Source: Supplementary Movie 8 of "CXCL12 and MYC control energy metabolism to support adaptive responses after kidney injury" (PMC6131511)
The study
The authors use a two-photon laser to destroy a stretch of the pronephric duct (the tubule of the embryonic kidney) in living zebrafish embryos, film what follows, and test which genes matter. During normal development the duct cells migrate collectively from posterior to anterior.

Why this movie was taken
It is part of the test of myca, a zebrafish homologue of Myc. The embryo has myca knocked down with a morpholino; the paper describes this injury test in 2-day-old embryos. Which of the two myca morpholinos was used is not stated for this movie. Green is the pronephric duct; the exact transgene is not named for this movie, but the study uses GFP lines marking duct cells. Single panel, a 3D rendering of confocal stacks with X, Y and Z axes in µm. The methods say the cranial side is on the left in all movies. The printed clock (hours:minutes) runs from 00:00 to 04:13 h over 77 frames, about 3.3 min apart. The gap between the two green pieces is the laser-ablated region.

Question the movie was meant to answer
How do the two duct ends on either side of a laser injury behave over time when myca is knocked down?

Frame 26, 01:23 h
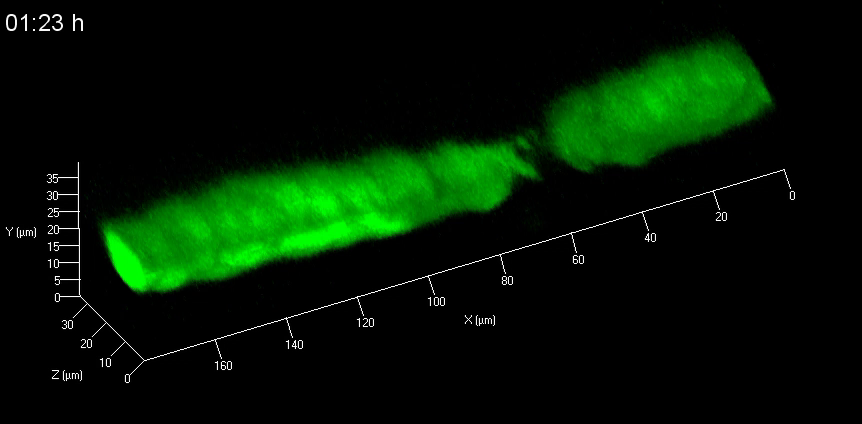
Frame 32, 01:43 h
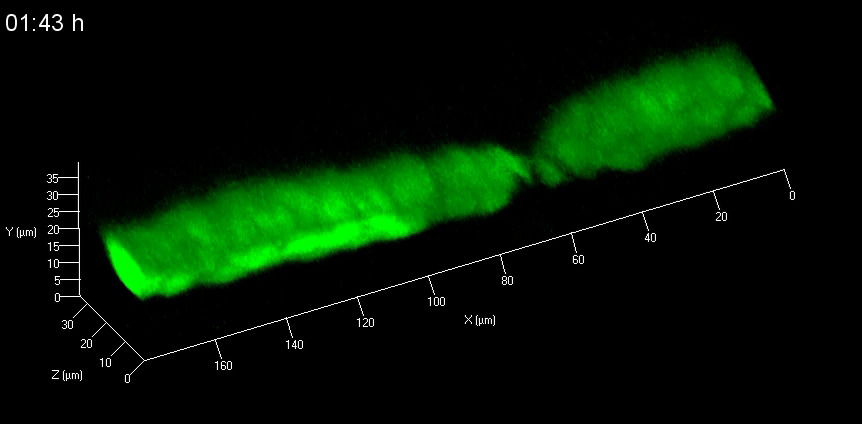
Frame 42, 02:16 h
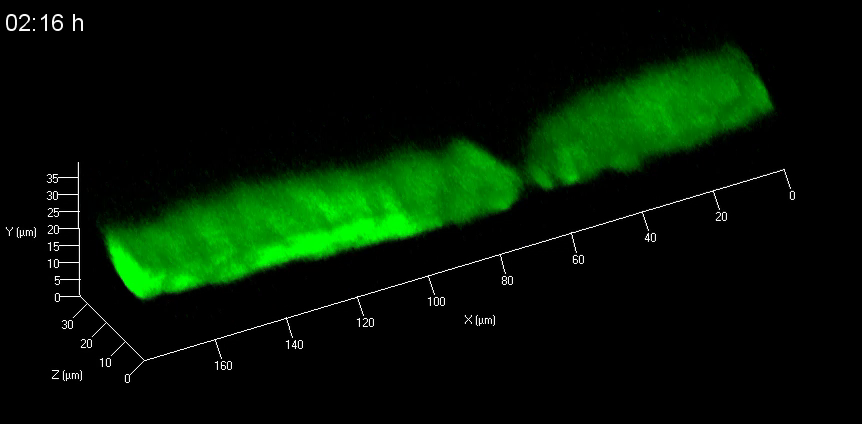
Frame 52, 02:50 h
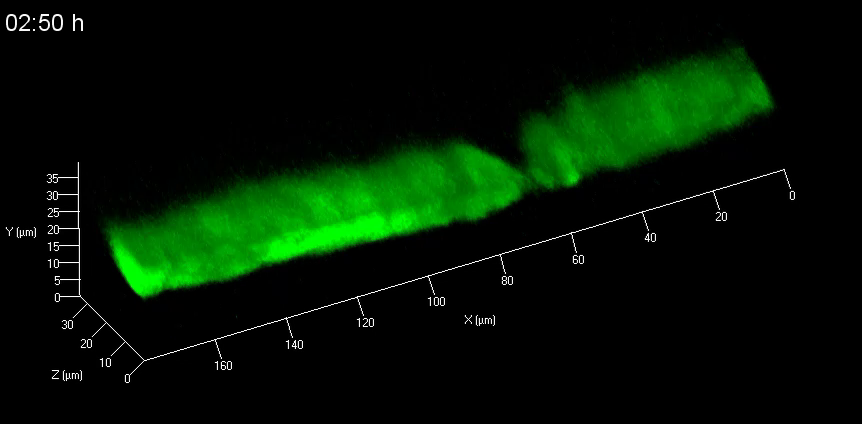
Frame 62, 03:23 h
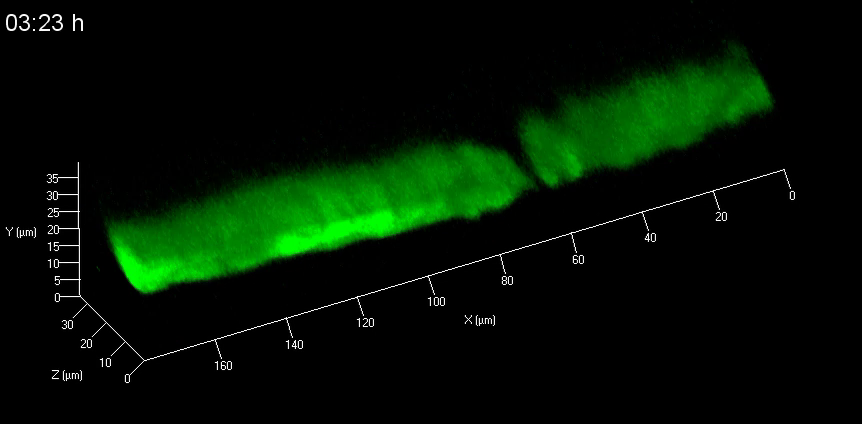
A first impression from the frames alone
Loss of the strongest contact coincides with abrupt recoil of one shoulder and is followed by a response of the other stump. Seen: the GFP link is strong at 02:00–02:06 and has faded by 02:13. Between 02:10 and 02:16 the blunt advancing front becomes a wedge as its upper shoulder draws back about 3 µm. After this the upper part of the opposite cut face moves about 4 µm into the wound. Later links, at about 02:33–02:40 and 03:33, also weaken within minutes. Established: contact inhibition of locomotion makes some migrating cells retract after they touch. Inference: the ends may touch and repel, or a tensile link may snap, rather than simply fail to reach each other. The opposite stump's late response could be triggered by the contact or by a pull through the link.

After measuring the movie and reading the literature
One shoulder of a healing kidney tube slips back
In one fish embryo with the gene myca knocked down, one side of an advancing cut kidney-tube end slipped back 4-5 µm as its thin bridge to the other end weakened, but a similar slip occurred before any contact in an embryo without the knockdown, so contact is not shown to be the cause.

The duct of the embryonic zebrafish kidney normally rejoins after a laser cut. In this myca-knockdown embryo a thin green bridge forms, but the tube does not regain full width. The question was whether the bridge breaking makes the advancing end recoil and the other end respond.

The test most needed went against that. In Movie 6, an embryo without the knockdown, the lower corner of the advancing end slipped about 6.4 µm relative to the upper corner while the gap was still about 18 µm wide, then recovered. A one-sided slip therefore does not require contact. It is one event in one embryo, over 24 rather than about 10 min, so frequencies cannot be compared.

The event itself is real in the rendered images of Movie 8. The upper shoulder withdraws 4-5 µm between frames 36-38 and 42-45, about five times the later jitter, while the lower edge holds or advances. The facing upper edge moves 4-5.5 µm in the same direction, about 8 min later, of which up to about 2 µm may be movement of the whole stump. Axes, frames and brightness on the left are stable.

The sequence is less clean than first described. The shoulder was already slipping while the bridge was brightening, and the facing edge was already creeping. Only 1 of 5 bridge peaks is followed by abrupt upper recoil with clear link loss. At mid-height, slips also follow peaks 33 and 65, but the first has almost no link loss. Overall association is not significant (r=0.16, p=0.22). The bridge includes a striped flap that moves between the ends, so part of the contour change is rearrangement of this material.

Seen: bridge weakening, one-sided slip, partner advance, in one embryo. Untested: repulsion, tension, adhesion and any role of myca. The second knockdown movie has no contact. No recoil after contact was found in Movies 1 and 6, and Movie 2 was judged by eye only.

The source paper already says that myca-depleted ends can fail to restore the duct despite contact, and its figure of this movie skips the event. It labels the advancing end distal, contradicting Methods. Drosophila tube fusion, where unbalanced pulling disturbs a new joint, is a loose analogue. The simplest account is ordinary reshaping of a duct front at a weak bridge; little is left as new.

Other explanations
1. Contact repulsion, about 7%. For: slip near the closest link. Against: the partner advances; the same stump re-advances at 0.11-0.20 µm/frame in frames 47-62 while in contact; 1 of 5 peaks; contact-free slip in Movie 6.
2. Tensile bridge letting go, about 13%. For: timing at frames 38-42. Against: slip starts before link loss; 4 µm in about 10 min is far slower than lamellar recoil of tens of µm/min, though 3.3-min frames would miss a fast phase; the link never vanishes.
3. Rotation or depth change in a single rendered view, about 12%. Against: lower edge and axes stable.
4. Threshold, bleaching or frame artefact, about 3%; checked in checks.
Flap or fragment changing sides (frames 19-26 and 33-42) is included in the best reading as a contributor; whether it is cell, protrusion or debris is unknown.
Mid-height changes over six frames after peaks 22, 33, 38, 49, 65: band -27..-24 gives +8.1, -2.7, -4.0, -0.4, -2.8; band -25..-22 gives +8.3, -5.4, -3.6, +0.8, -3.5; band -29..-26 gives +7.5, -3.0, -4.3, -0.6, +0.1. So mid-height slips also follow peaks 33 and 65, which favours a loose association there; but 33 has almost no link loss (93 to 81), and link and edge partly share the same pixels.

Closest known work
Nearest: PMC6131511 (source, opened): same movie, contact without patency. New here only: the minute-scale shape sequence in one embryo, and a one-sided pre-contact slip in Movie 6.
PMC4092191 (opened by keyword): pronephros sheets migrate until contact restores continuity; no passage on recoil returned.
PMC9455417, PMC9322613 (opened by keyword): same injury model, reduced migration or protrusions in other knockdowns.
PMC4832058 (opened by keyword): Drosophila tracheal tip cells pull in a tug-of-war; low E-cadherin impairs maturation of the contact. Similar idea; developmental, other tissue.
PMC4398973 (opened by keyword): Drosophila hemocyte contact inhibition; both partners recoil within seconds. Here one side slips and the other advances, over minutes.
PMC4552721, PMC5988567: search results only.

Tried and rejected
'Link loss triggers recoil' as a rule: 1 of 5 peaks for the abrupt upper recoil, p=0.22. 'Shoulder slip needs contact': contradicted by one event in Movie 6. 'Partner response is new after contact': it was already creeping. Frame, brightness and threshold artefacts: rejected. Movie 9 as replicate: no contact. My first report said Movies 1 and 6 had been measured for recoil; only gap closure had been, and the Movie 1 rows missed the upper duct. Both were redone in a check: Movie 1 mid-band gap closes by about frame 49 at threshold 30 and stays closed; its upper band closes by frame 57-61, with only unrelated dark stretches far to the right later; its low band never fully closes by frame 81. Movie 6 drift is large (about -187 px over the film by right-region correlation, different on the left), so only the upper-lower difference is relied on. Saturated edge values where the bridge crosses threshold were discarded.

